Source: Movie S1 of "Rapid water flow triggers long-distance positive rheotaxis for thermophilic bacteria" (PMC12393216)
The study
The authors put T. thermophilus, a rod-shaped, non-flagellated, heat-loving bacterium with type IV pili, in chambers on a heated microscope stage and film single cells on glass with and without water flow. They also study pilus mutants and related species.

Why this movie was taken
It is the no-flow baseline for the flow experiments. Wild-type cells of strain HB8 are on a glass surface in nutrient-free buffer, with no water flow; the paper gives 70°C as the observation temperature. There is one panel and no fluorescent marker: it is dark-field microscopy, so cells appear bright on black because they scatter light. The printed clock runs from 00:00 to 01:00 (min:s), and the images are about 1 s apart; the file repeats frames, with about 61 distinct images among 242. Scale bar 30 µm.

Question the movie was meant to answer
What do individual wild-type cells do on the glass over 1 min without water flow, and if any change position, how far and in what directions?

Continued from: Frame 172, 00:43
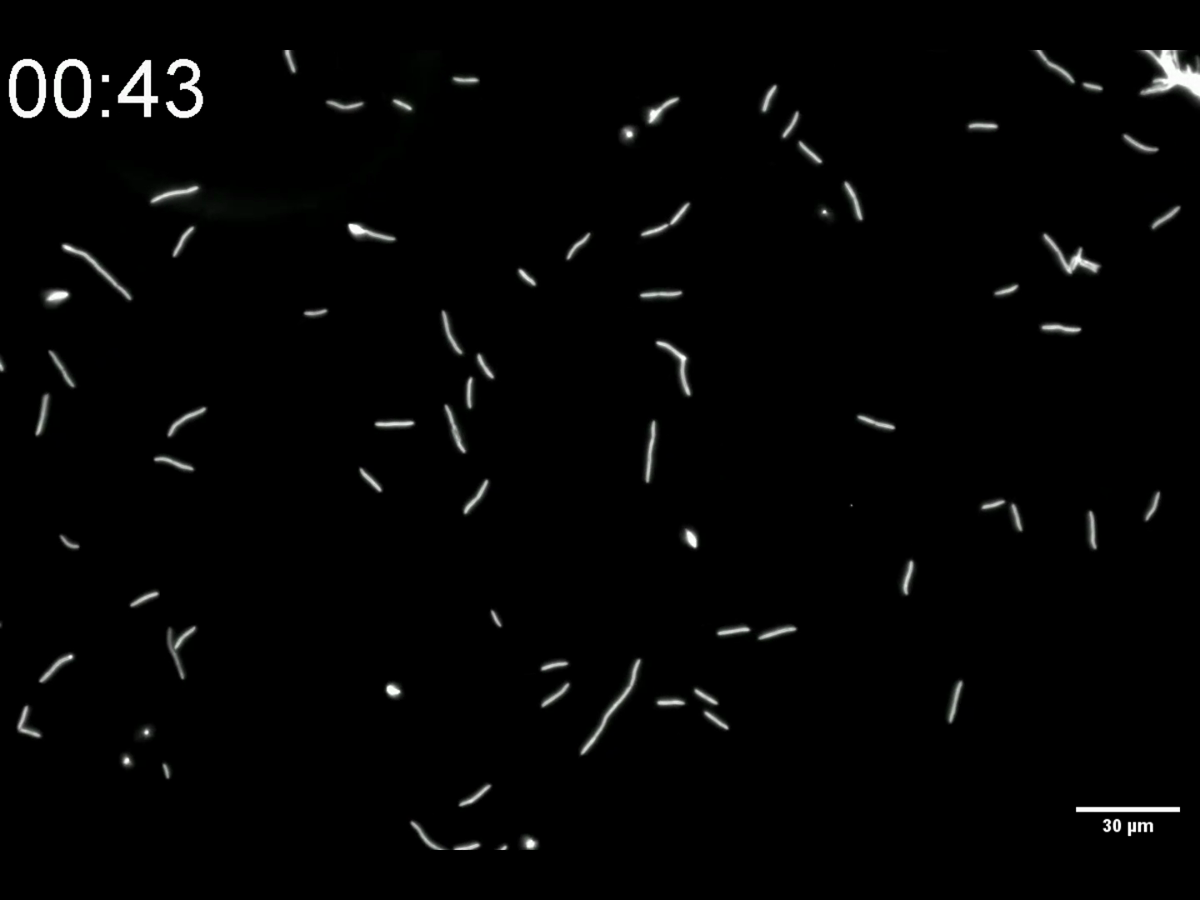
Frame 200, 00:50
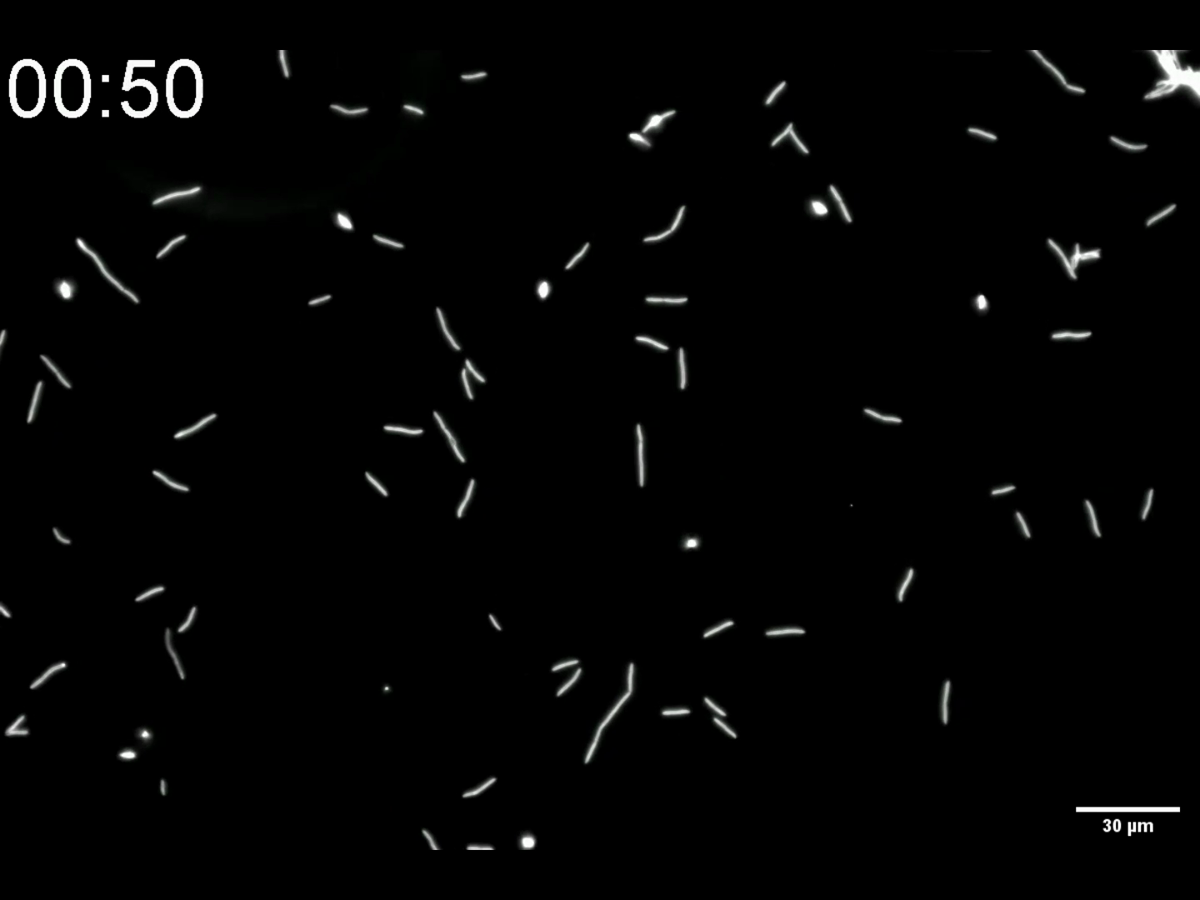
The jointed pair above centre comes apart: its two arms stay hinged until 00:48, then lie about 3 µm apart by 00:50. These are the two cells that came together at 00:26, so the joint was a pole-to-pole contact about 20 s old rather than a septum; opposing pilus pulls probably ended it. The lower long rod now kinks near its upper third, so it may be a chain with a flexible joint, although no separation shows.

Cells keep rearing up. A short rod at right is end-on by 00:45 and stays up, while one left of centre is partly tilted at 00:46, lies flatter again, and is upright by 00:50, as if its trailing pole needed two tries to release. That same cell had already stood from 00:25 to 00:37, so individuals repeat the cycle.

Contacts still turn over: the upper-left spot-and-rod pair separates, two upper rods meet in a V, and a pair at upper right joins end to end. Below centre, neighbours crawl apart, one about 4–5 µm and the other about 2 µm, so headings remain individual.

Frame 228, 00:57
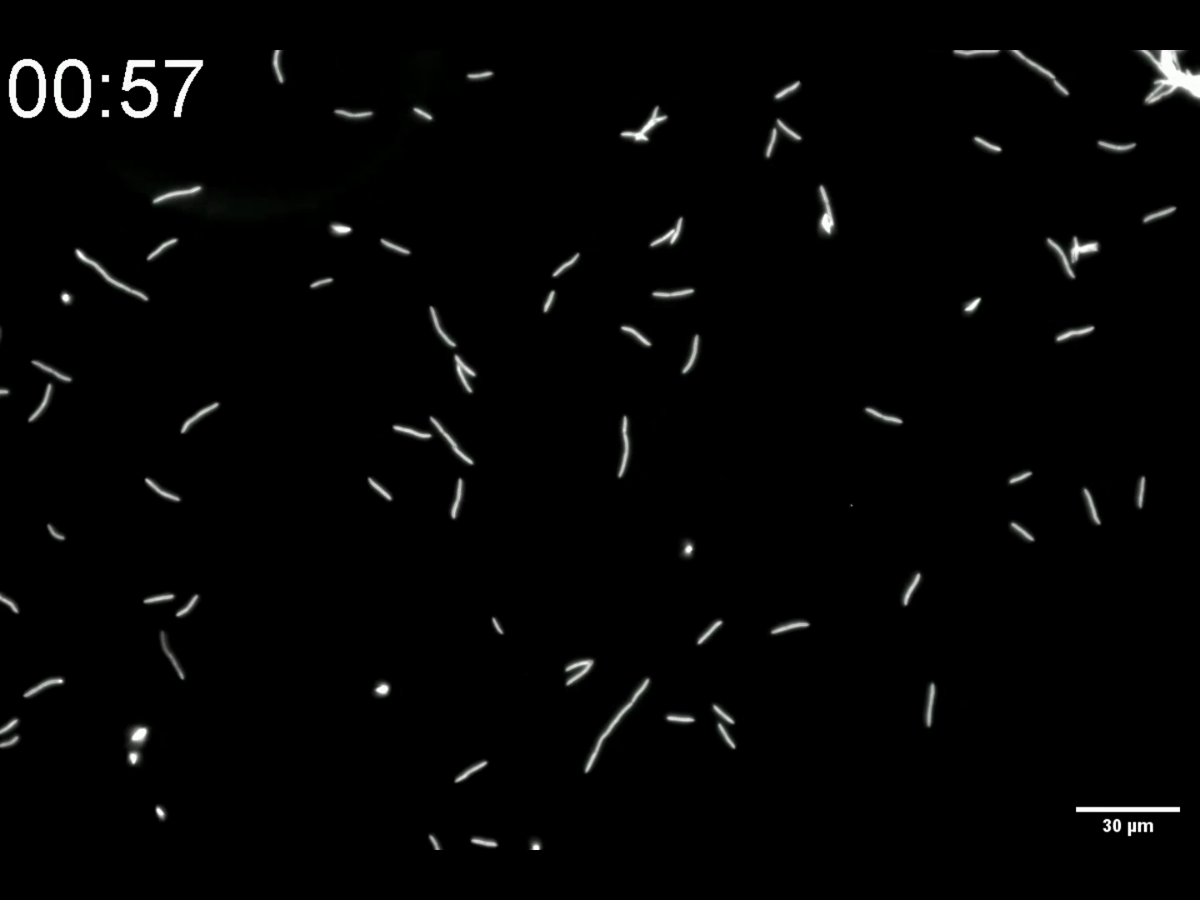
Contacts and standing posture both stay unstable to the end of the minute. The curved outline at upper centre is the two rods that met end to end at 00:43. It stays smooth until 00:55, but by 00:57 the arms overlap like a closing hinge as the touching poles slide past each other, probably because each cell is pulled separately. The lower long chain instead straightens its kink as its upper pole swings about 6 µm, and it does not break.

The upright cell left of centre drops flat at 00:52 and stays down, while a short rod at lower left shifts about 7 µm and is end-on by 00:55. Other upright cells dim to a speck and brighten again within 1–3 s. A wobbling free end probably changes how much light they scatter, so a faint point can be a standing cell; in other work, *T. thermophilus* attached upright by one pole flaps in still buffer [PMC12024867].

At upper right, an upright cell meets its neighbour at 00:51 as that rod swings over, and has moved about 5 µm to the rod's pole by 00:57 without lying flat, so standing does not stop movement. Flat rods move up to about 6 µm with no common heading.

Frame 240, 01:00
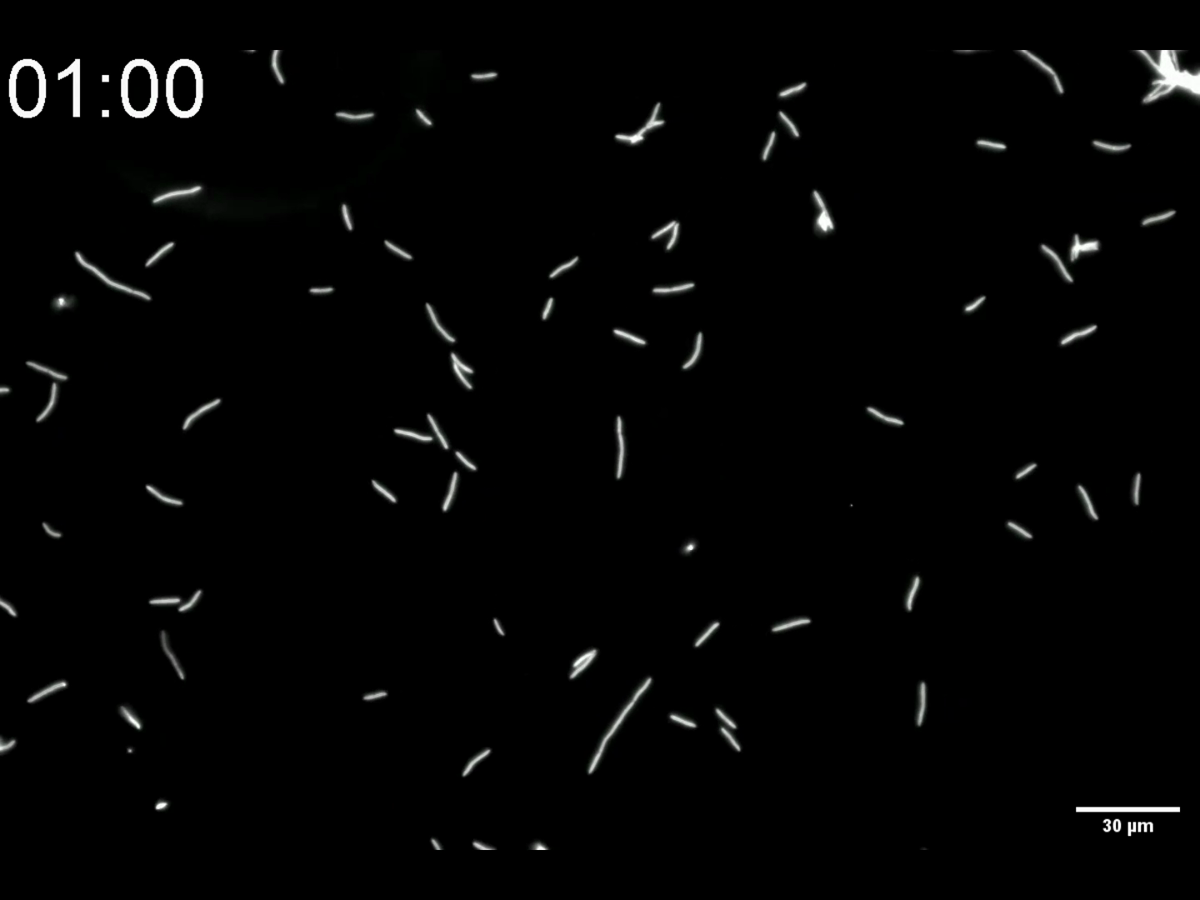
In these last seconds the cells mostly let go of the standing posture. The tilted cell at upper left lies flat by 00:58, the cell left of the long lower chain is going down at 00:58 and lies flat by 01:00, and one of the paired lower-left spots falls into a rod by 01:00. Its partner and the central standing cell dim to specks; the central one is already recovering, as expected for a wobbling free end.

The long rod left of centre, one outline at 00:58, is two cells by 00:59, about 11 and 7–8 µm long with a gap of only 1–2 µm. These are the two cells left overlapping after the mid-field V came apart: their joint outline has stretched from about 15 µm at 00:43 to 19 µm at 00:58, far too fast for growth, so they have been sliding along each other until their poles parted. No chain broke.

Flat cells shift up to about 2–3 µm in 3 s, still in different directions. Without flow, the cells move individually, a few micrometres at a time, with no common heading. Pili remain the likely motor, but this movie alone cannot exclude some thermal jostling.

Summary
*T. thermophilus* rods crawl individually over glass without flagella or flow. From other work, type IV pili extend, attach and retract to pull the cell; they are not visible here. Movement lasts from the first seconds to 01:00. A typical flat rod covers about 3 µm in 6–7 s (0.4–0.5 µm/s, close to the 0.4 µm/s reported for this species [PMC12024867]), and the fastest about 6–7 µm (1.0–1.2 µm/s). Many keep a rough course all minute while neighbours go elsewhere. Such persistence makes thermal jostling a poor main explanation. In the study's mutant movie without flow, nearly all tracked cells lacking either or both pilus retraction ATPases stay within about 1 µm over 30–60 s while wild-type cells travel 12–20 µm, which supports pilus retraction.

Cells also switch posture: flat rods rear onto one pole (00:25, 00:50) and upright ones fall (00:20, 00:52, 00:58), sometimes within a second, and single cells repeat the cycle. Probably one pole holds while the other grips or releases.

Contacts are temporary. Several shapes that look like one long or jointed cell are separate cells that met: a fallen cell and its neighbour above centre (00:26 to 00:49), two rods at upper centre (from 00:43), and an overlapping mid-field pair that slid apart at 00:59.

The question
Most wild-type cells change position, by widely different amounts and in different directions. From 00:00 to 01:00, the long mid-field rod goes about 30 µm left, mostly broadside. At right, one short rod moves about 27 µm right, another about 32 µm left, and a third about 29 µm up. A rod near the lower centre goes furthest, about 36 µm obliquely up and right by 00:53. Many others end 10–28 µm from their start (median about 20 µm), and a few only 1–5 µm. There is no shared heading: the average displacement of 41 tracked objects is under 2 µm, within its error, which argues against residual flow or drift.

The movie answers the question clearly for isolated cells, and frames 00:00, 00:20, 00:32, 00:50 and 01:00 show it. Distances are approximate, colliding cells are hard to follow, and a bias of a few micrometres could be missed. By itself it does not identify the motor.

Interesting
1. Rods can travel broadside persistently; the long mid-field rod does so for the whole minute. Pili at both poles may pull toward the same side, implying coordination between poles. I am confident of the movement, not the cause. Fluorescently labelled pili, followed at both poles of one cell, would test it.

2. Separate cells meet, look like one jointed cell for about 4 s to more than 20 s, then part. Poles may stick briefly, perhaps through pili, or meet by chance. I am sure of this for the pairs followed second by second. Comparing contact times with simulated chance encounters, and with cells lacking pili, would test adhesion; membrane dye would show whether the longest rods are true chains.

3. Upright or tilted cells fall from roughly 15 at 00:00 to about five at 01:00. In other work the upright posture is characteristic of nutrient-poor conditions [PMC12024867], so nutrient lack alone would not predict this decline; the population may be settling onto the glass or responding to illumination. Confidence is moderate: the decline is steady over ten-second averages, but single counts fluctuate and dim specks can be missed. Longer movies with varied light, time since loading and buffer would test this.

